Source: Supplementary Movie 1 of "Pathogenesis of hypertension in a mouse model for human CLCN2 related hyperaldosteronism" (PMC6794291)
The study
Mutations in the gene for ClC-2 are found in patients whose adrenal glands make too much aldosterone. The authors made knock-in mice with a constitutively open ClC-2 (the Clcn2 op allele) and study the zona glomerulosa cells, the adrenal cortex cells that make aldosterone, and the animals' physiology.

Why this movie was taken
It shows the wild-type mice (label Clcn2 +/+), as the comparison for a matching movie of homozygous op mice. It films a living 250 µm adrenal slice (Methods: left glands of male mice, 8 to 15 weeks old) loaded with the calcium dye Fura-2 AM, under basal conditions with no stimulus added. Colour shows the Fura-2 340/380 fluorescence ratio in arbitrary units, printed colour bar 0.40 (blue) to 1.60 (red); a higher ratio means more cytosolic calcium. Single panel, x40 objective, one image per second, about two minutes of real time played six times faster. No clock or scale bar is visible in the frames supplied.

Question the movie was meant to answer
How does calcium in wild-type zona glomerulosa cells behave over time without stimulation?

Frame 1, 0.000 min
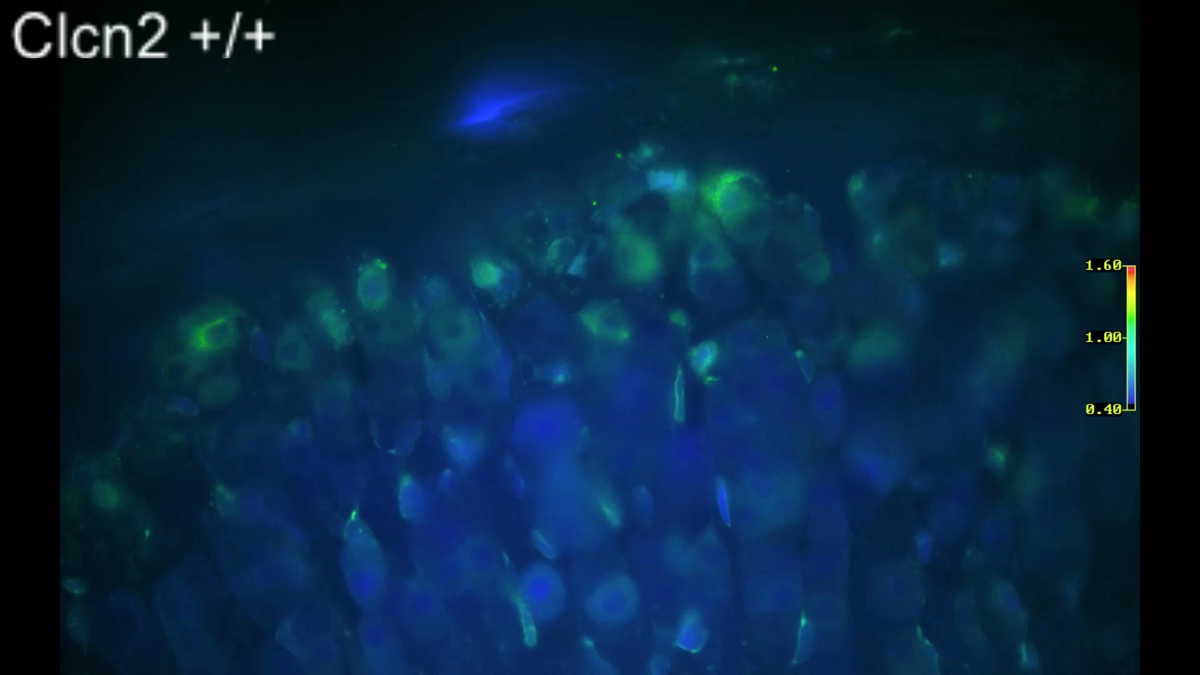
The slice cuts through the outer adrenal cortex. The dim, fibrous capsule lies outside, clusters of rounded zona glomerulosa cells sit just beneath it, and deeper cells line up in the radial cords typical of zona fasciculata. The slender profiles between the cords are probably endothelial or other stromal cells along the sinusoids.

From other work, glomerulosa cells are held near the potassium equilibrium potential by TASK-type potassium channels. Angiotensin II or raised plasma potassium depolarises them, voltage-gated calcium channels (notably T-type Cav3.2) open, and the calcium that enters drives aldosterone synthesis, including CYP11B2 expression. In intact slices these cells can also fire voltage and calcium oscillations. An open ClC-2 would be expected to let chloride leave and depolarise the membrane, so this wild-type slice asks how active the cells are with normal ClC-2 and no added stimulus.

At this moment cytosolic calcium is low in most cells, with Fura-2 ratios toward the bottom of the scale. A scattered minority under the capsule reads higher, around 1.0 or somewhat above, while their neighbours stay low, so the cells are not in a uniform state. One frame cannot tell whether these are caught mid-spike, have a steadily raised baseline, or were damaged by slicing.

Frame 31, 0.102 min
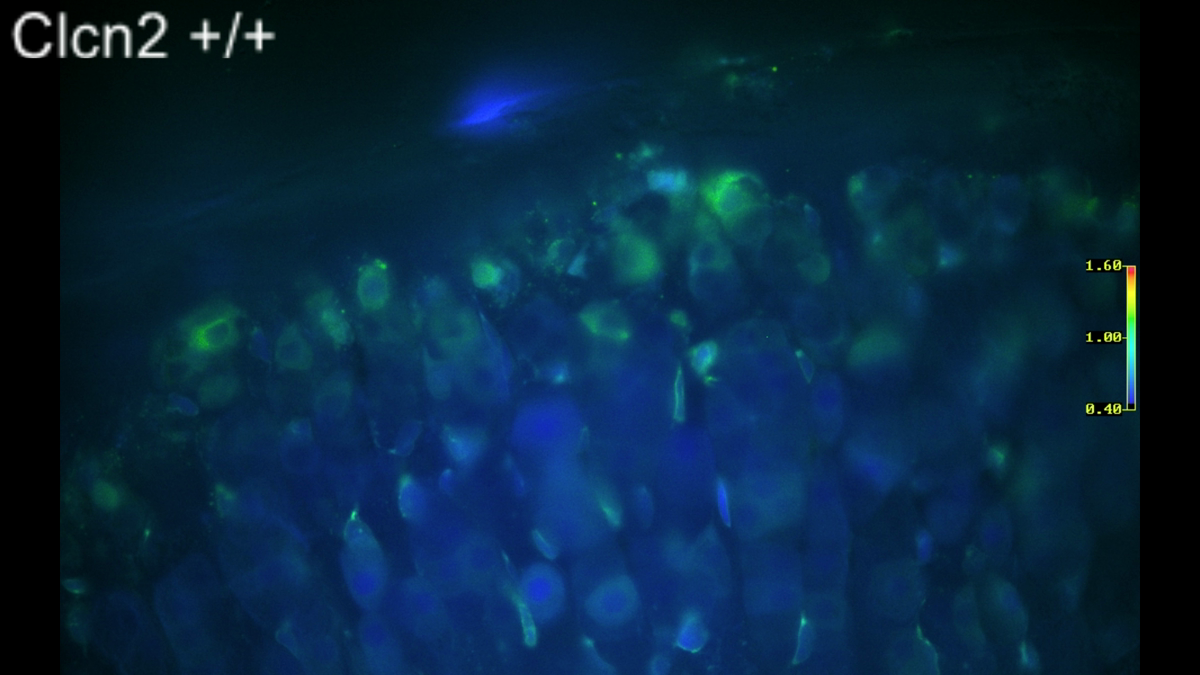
The zona glomerulosa cells stay quiet over these six seconds. No cell under the capsule shows a Fura-2 ratio rise or fall that stands out from frame-to-frame noise, and the fasciculata cords remain low as well. With no added angiotensin II or potassium, most cells are probably still hyperpolarised enough by their potassium conductance to keep voltage-gated calcium entry small, although membrane voltage is not measured here.

The minority with higher ratios hold their level instead of decaying. In other glomerulosa slice recordings, single calcium spikes last roughly a second or a few seconds, so a brief spike caught at the start now looks unlikely for these cells. A steadily raised baseline, a slow plateau or slicing damage with leaky calcium handling all remain possible. Six seconds is also too short to call the low cells silent, since spontaneous bursts can be separated by much longer pauses.

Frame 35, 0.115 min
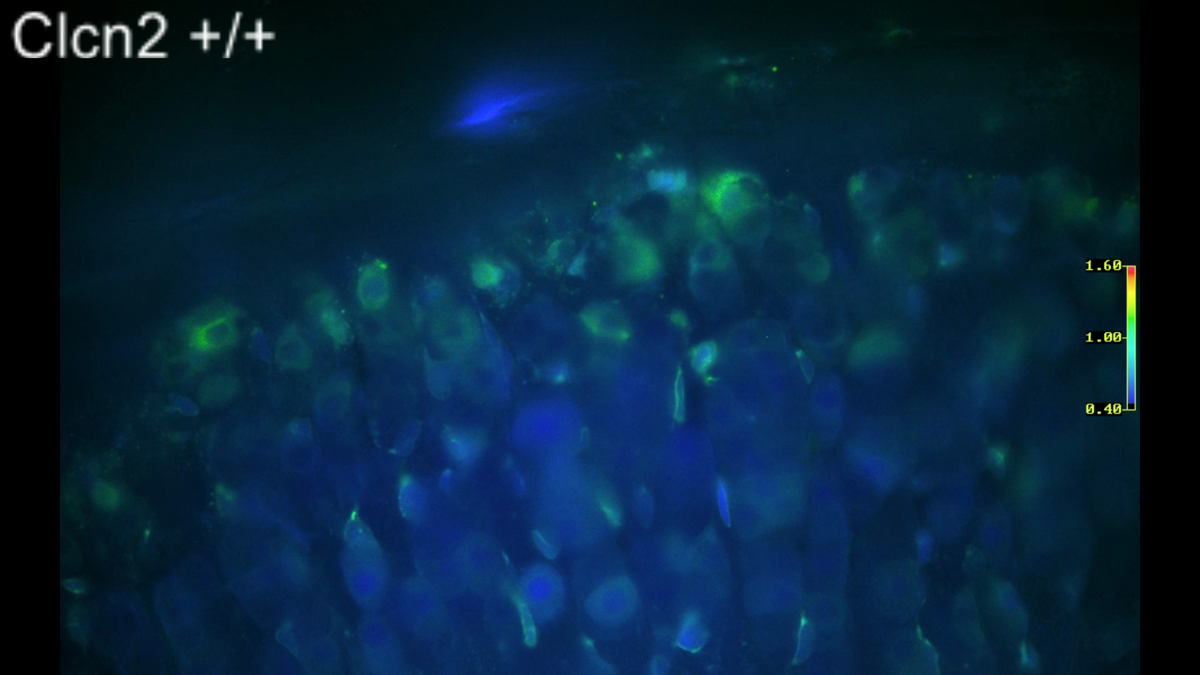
The glomerulosa cells remain quiet: over less than a second by the labels, no cell beneath the capsule starts or ends a calcium rise. The higher-ratio minority keeps the same level and the low neighbours stay low, while the small differences deeper in the cords are no larger than frame-to-frame flicker. This interval could catch the sharp upstroke of a spike but is too short to show a slow drift, so it adds little to the case for basal silence.

The steady cells do offer one clue. In several of them, the signal is strongest in the cytoplasm around a lower-ratio centre, probably the nucleus. Raised cytosolic calcium usually spreads into the nucleus too, so part of this fixed signal may come from Fura-2 trapped in organelles or from autofluorescence. The ratio alone therefore does not show that these cells are actively signalling.

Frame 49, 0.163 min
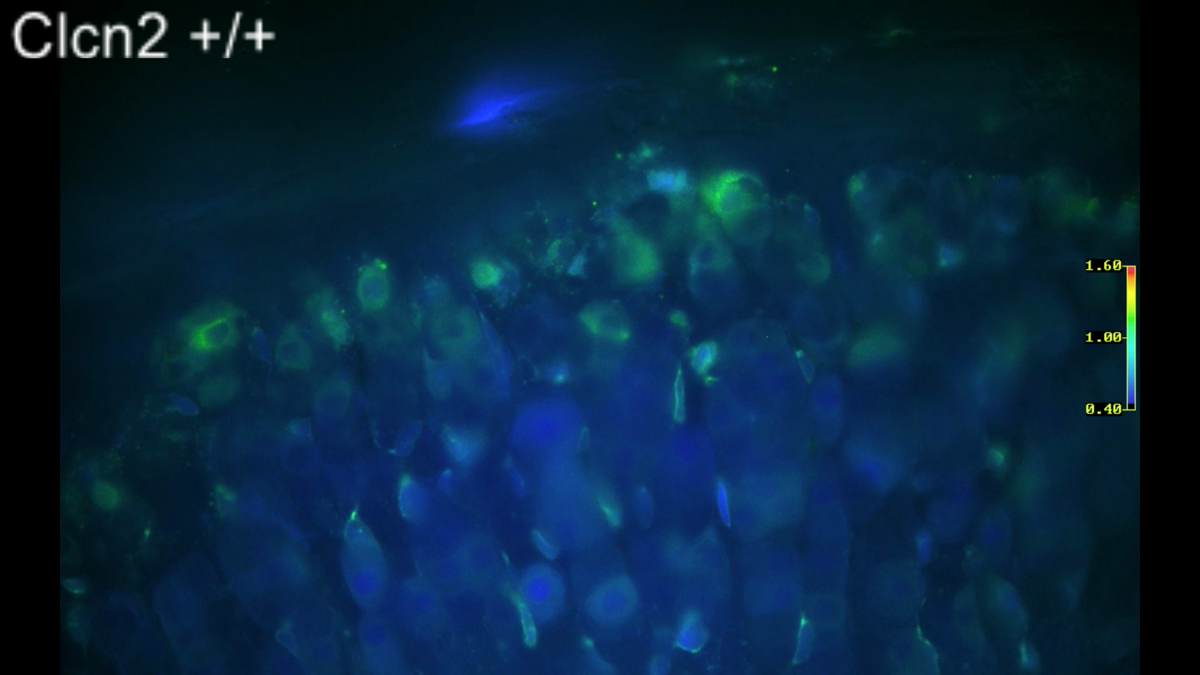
The glomerulosa cells stay at rest for about three more seconds. No cell beneath the capsule moves from a low Fura-2 ratio to a high one, or back. The brightest cells keep their level beside low neighbours, and slight shading changes in the deeper cords do not build into a rise in any one cell. This interval is long enough to contain much of a typical glomerulosa spike, so the silence is somewhat more informative than before. It fits calcium entry being balanced by pumping and extrusion, probably with the membrane too negative to open many voltage-gated channels.

The unchanged high-ratio cells make brief spiking less likely still, but cannot separate a steady plateau from damage or fixed background signal.

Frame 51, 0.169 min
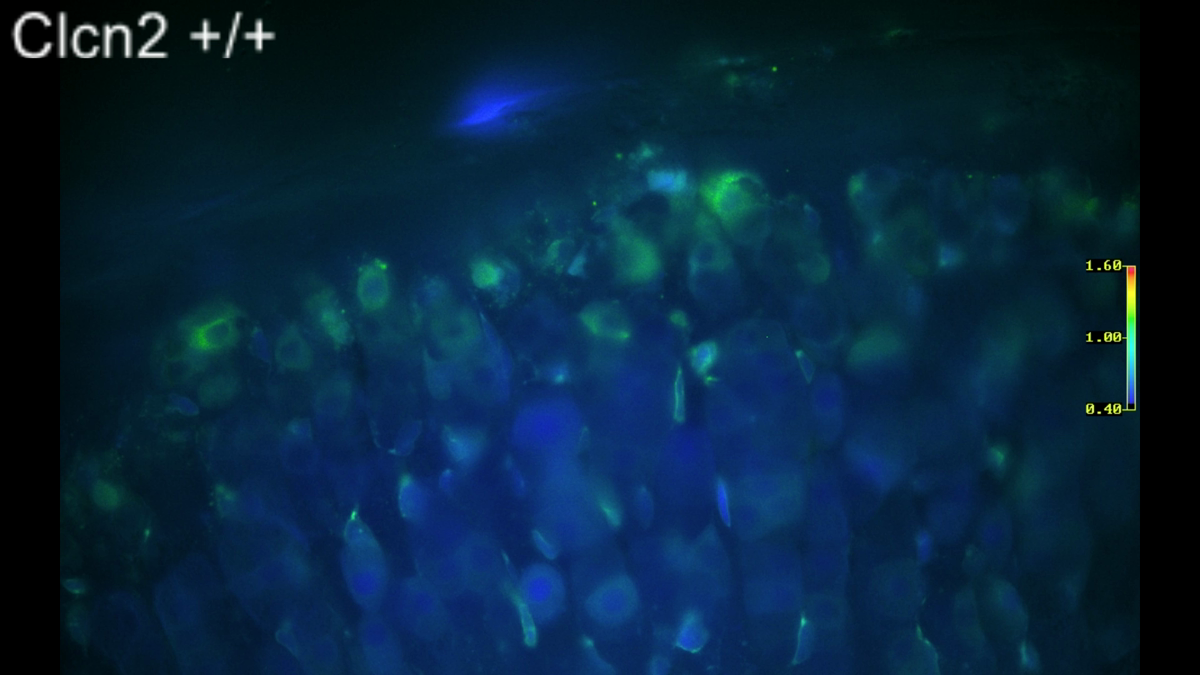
The glomerulosa cells show no calcium event here. Cells under the capsule hold their Fura-2 ratios, the higher-ratio minority neither decays nor climbs, and the faint shading in the deeper cords is no more than flicker. Steady ratios fit calcium entry and removal staying in balance, but less than half a second, with only one new image, cannot explain why a few cells sit higher.

The quiet period so far is about ten seconds. From other work, glomerulosa cells in mouse slices fire few calcium signals without stimulation, whereas angiotensin II drives spikes at about 0.5 Hz in bursts lasting a median of about 14 seconds (PMC7125102). A cell already bursting would therefore probably have shown several spikes by now, but ten seconds says little about rare spontaneous bursts.

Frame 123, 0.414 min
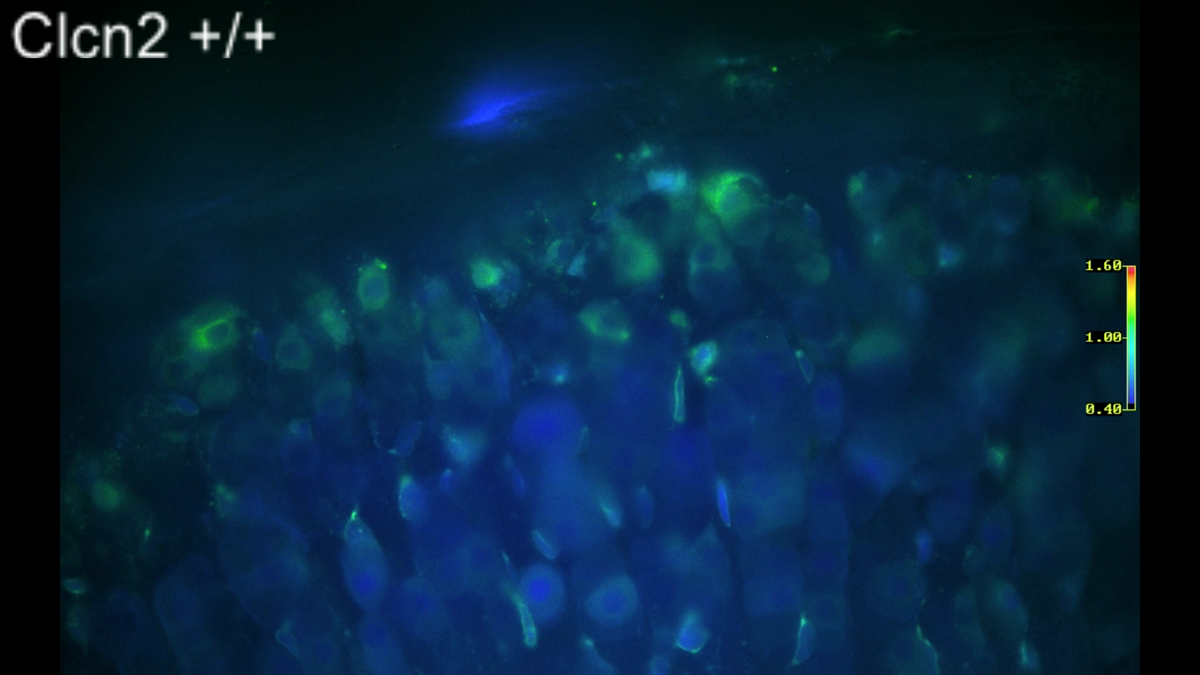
The glomerulosa cells stay free of calcium spikes through the next 15 seconds: no low-ratio cell under the capsule rises and no wave passes between neighbours. With about one image per second, a spike lasting a second or more should have shown. This fits small calcium entry matched by removal, probably because potassium conductance outweighs the depolarising pull of normally gated ClC-2; voltage and chloride current are not measured here.

The one clear change is outside the glomerulosa. A slender, probably stromal profile between the cords lets its Fura-2 ratio fall from about 0.75 to 0.67 over some ten seconds and then settle, while the cells beside it hold steady. Its calcium probably relaxed from a raised level, so this slice can report a calcium change when one happens. One soft-edged subcapsular glomerulosa cell also slips very slightly, from about 0.95 to 0.93, while the brightest rimmed cell keeps its level, so general dye bleaching is an unlikely cause.

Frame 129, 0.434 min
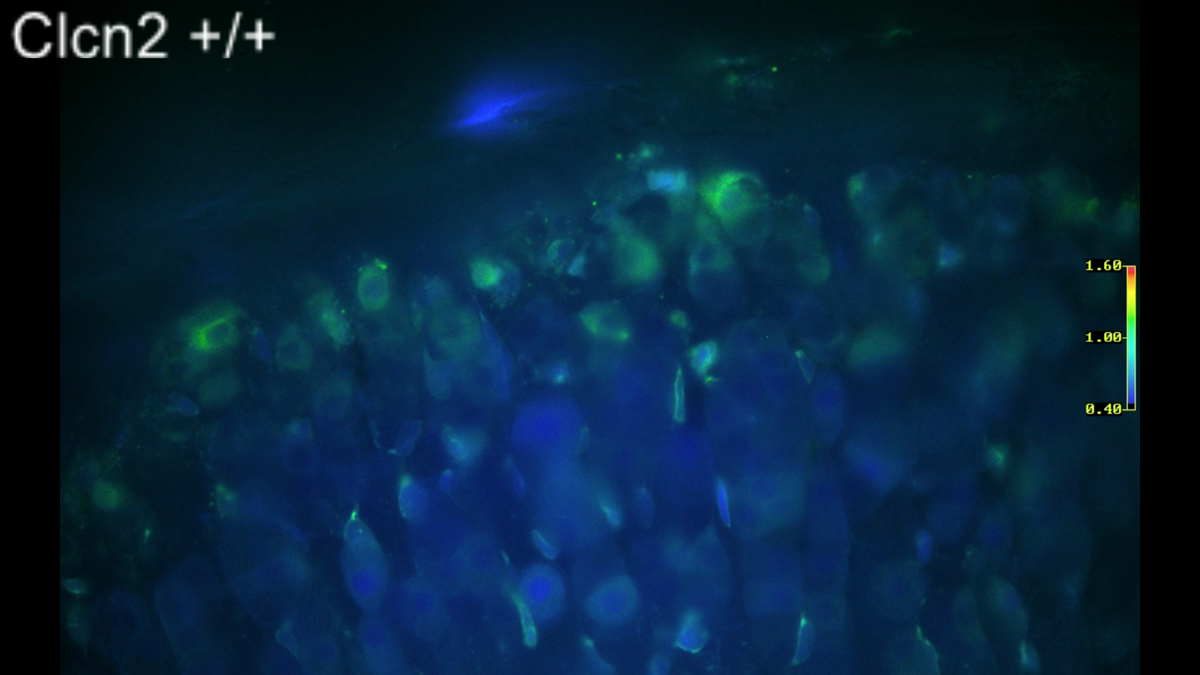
The glomerulosa cells show no calcium event in this stretch of just over a second. The higher-ratio cells keep their levels, their low neighbours stay low, and the small shifts at the border with the fasciculata cords are only flicker. Two new images are enough to show a spike in progress, but not to exclude bursts separated by pauses.

The simplest reading is that, without angiotensin II or added potassium, potassium conductance still dominates and normally gated ClC-2 passes too little chloride current to bring the membrane to the threshold of T-type channels. That is inference, because neither voltage nor current is recorded. Quiet cells could also reflect poor health after slicing, and without a stimulus this movie cannot show that they are still able to respond.

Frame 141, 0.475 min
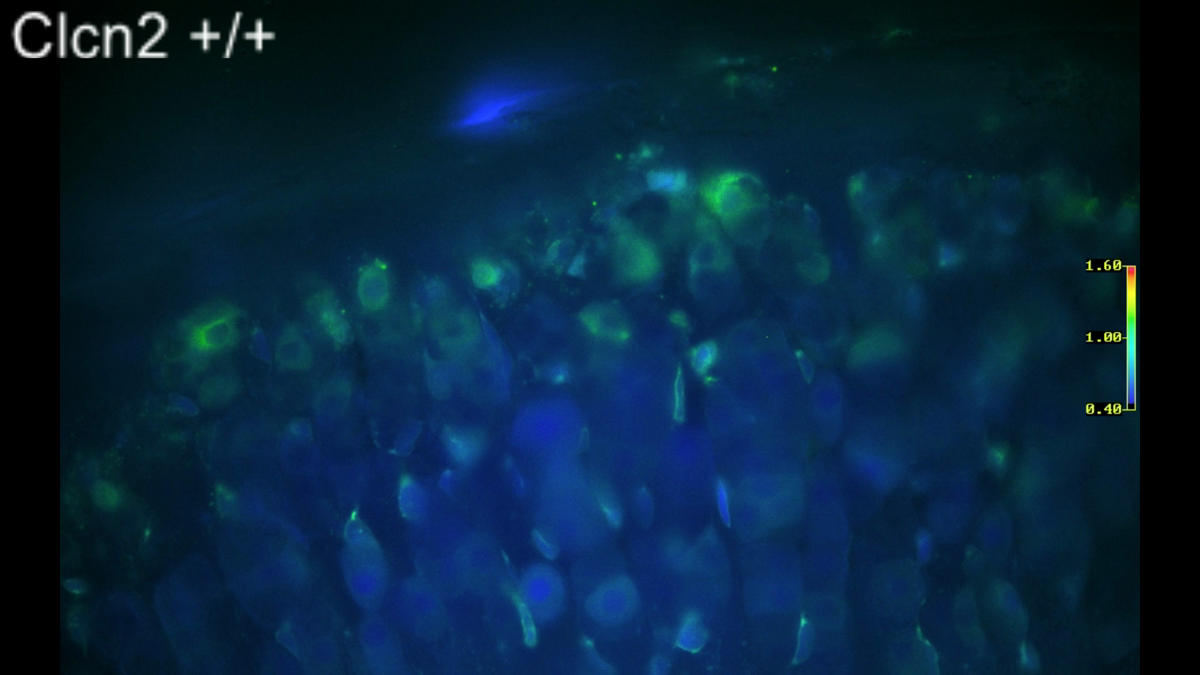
The glomerulosa cells remain at basal calcium for about two and a half more seconds, with no rise or spread of activity between neighbours. The strongest cell under the capsule keeps its high Fura-2 ratio around a lower-ratio nucleus, while adjacent low cells stay low. Whatever raises that cell's signal, it does not recruit its neighbours over this interval. The fasciculata cords are unchanged too.

This persistence supports a stable balance between calcium entry and removal in most wild-type cells. Normally gated ClC-2 probably adds too little depolarising current to sustain calcium entry, but only comparison with the op slice can test its contribution.

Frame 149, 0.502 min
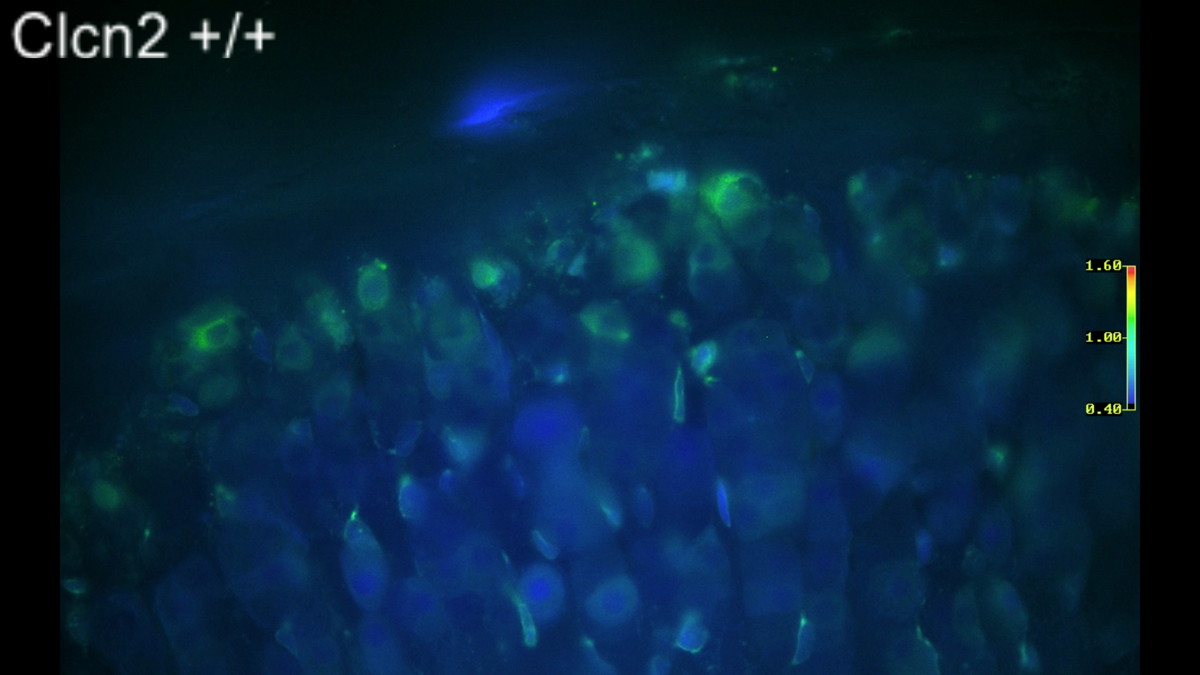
The glomerulosa cells stay at basal calcium for between one and two more seconds. No cell under the capsule starts or ends a rise, whether it began with a high or a low Fura-2 ratio, and faint shading differences in the deeper cords do not build. The stretch holds only about two new images, so it adds little to the case against bursts.

Several slender, probably stromal profiles between the cords also hold higher ratios than the steroid-producing cells beside them. A raised ratio is therefore not unique to glomerulosa cells and need not reflect their excitability; differences in dye handling, autofluorescence or injury could contribute. The wild-type glomerulosa is thus best described as mixed in level with no spiking so far, consistent with normally gated ClC-2 not driving sustained calcium entry at rest.

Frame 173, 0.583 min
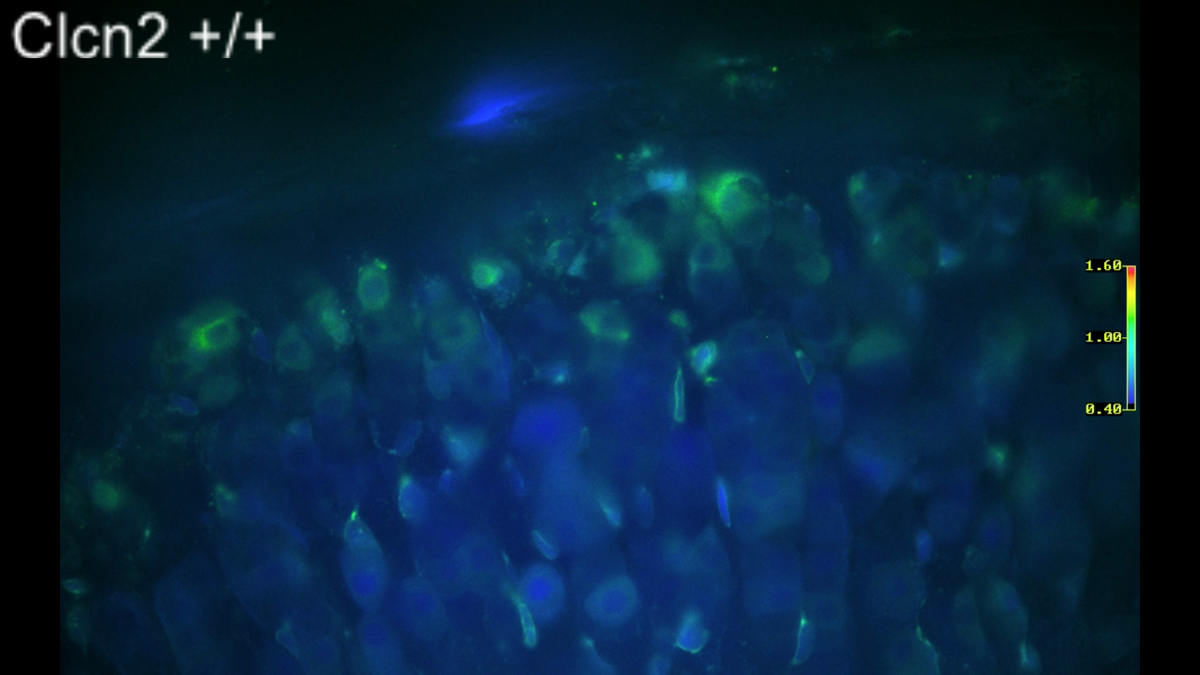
The glomerulosa cells fire no calcium spike over about five more seconds. No cell beneath the capsule leaves its Fura-2 ratio for a rise, and no activity passes to neighbours. The higher-ratio rimmed cells and slender stromal profiles stay level, and slight shading in the upper cords only flickers. With about one image per second, spikes lasting a second or more should have shown, but five seconds cannot exclude bursts with longer pauses.

From other work, ClC-2 activates at voltages negative to the chloride equilibrium potential, and glomerulosa cells keep intracellular chloride high, so its opening near rest should give a depolarising chloride efflux (PMC12852535). The absence of rises suggests that potassium conductance probably offsets any such current here, rather than that ClC-2 is shut. Current and voltage are not measured, and with no stimulus given, poor slice health remains an alternative explanation for the quiet.

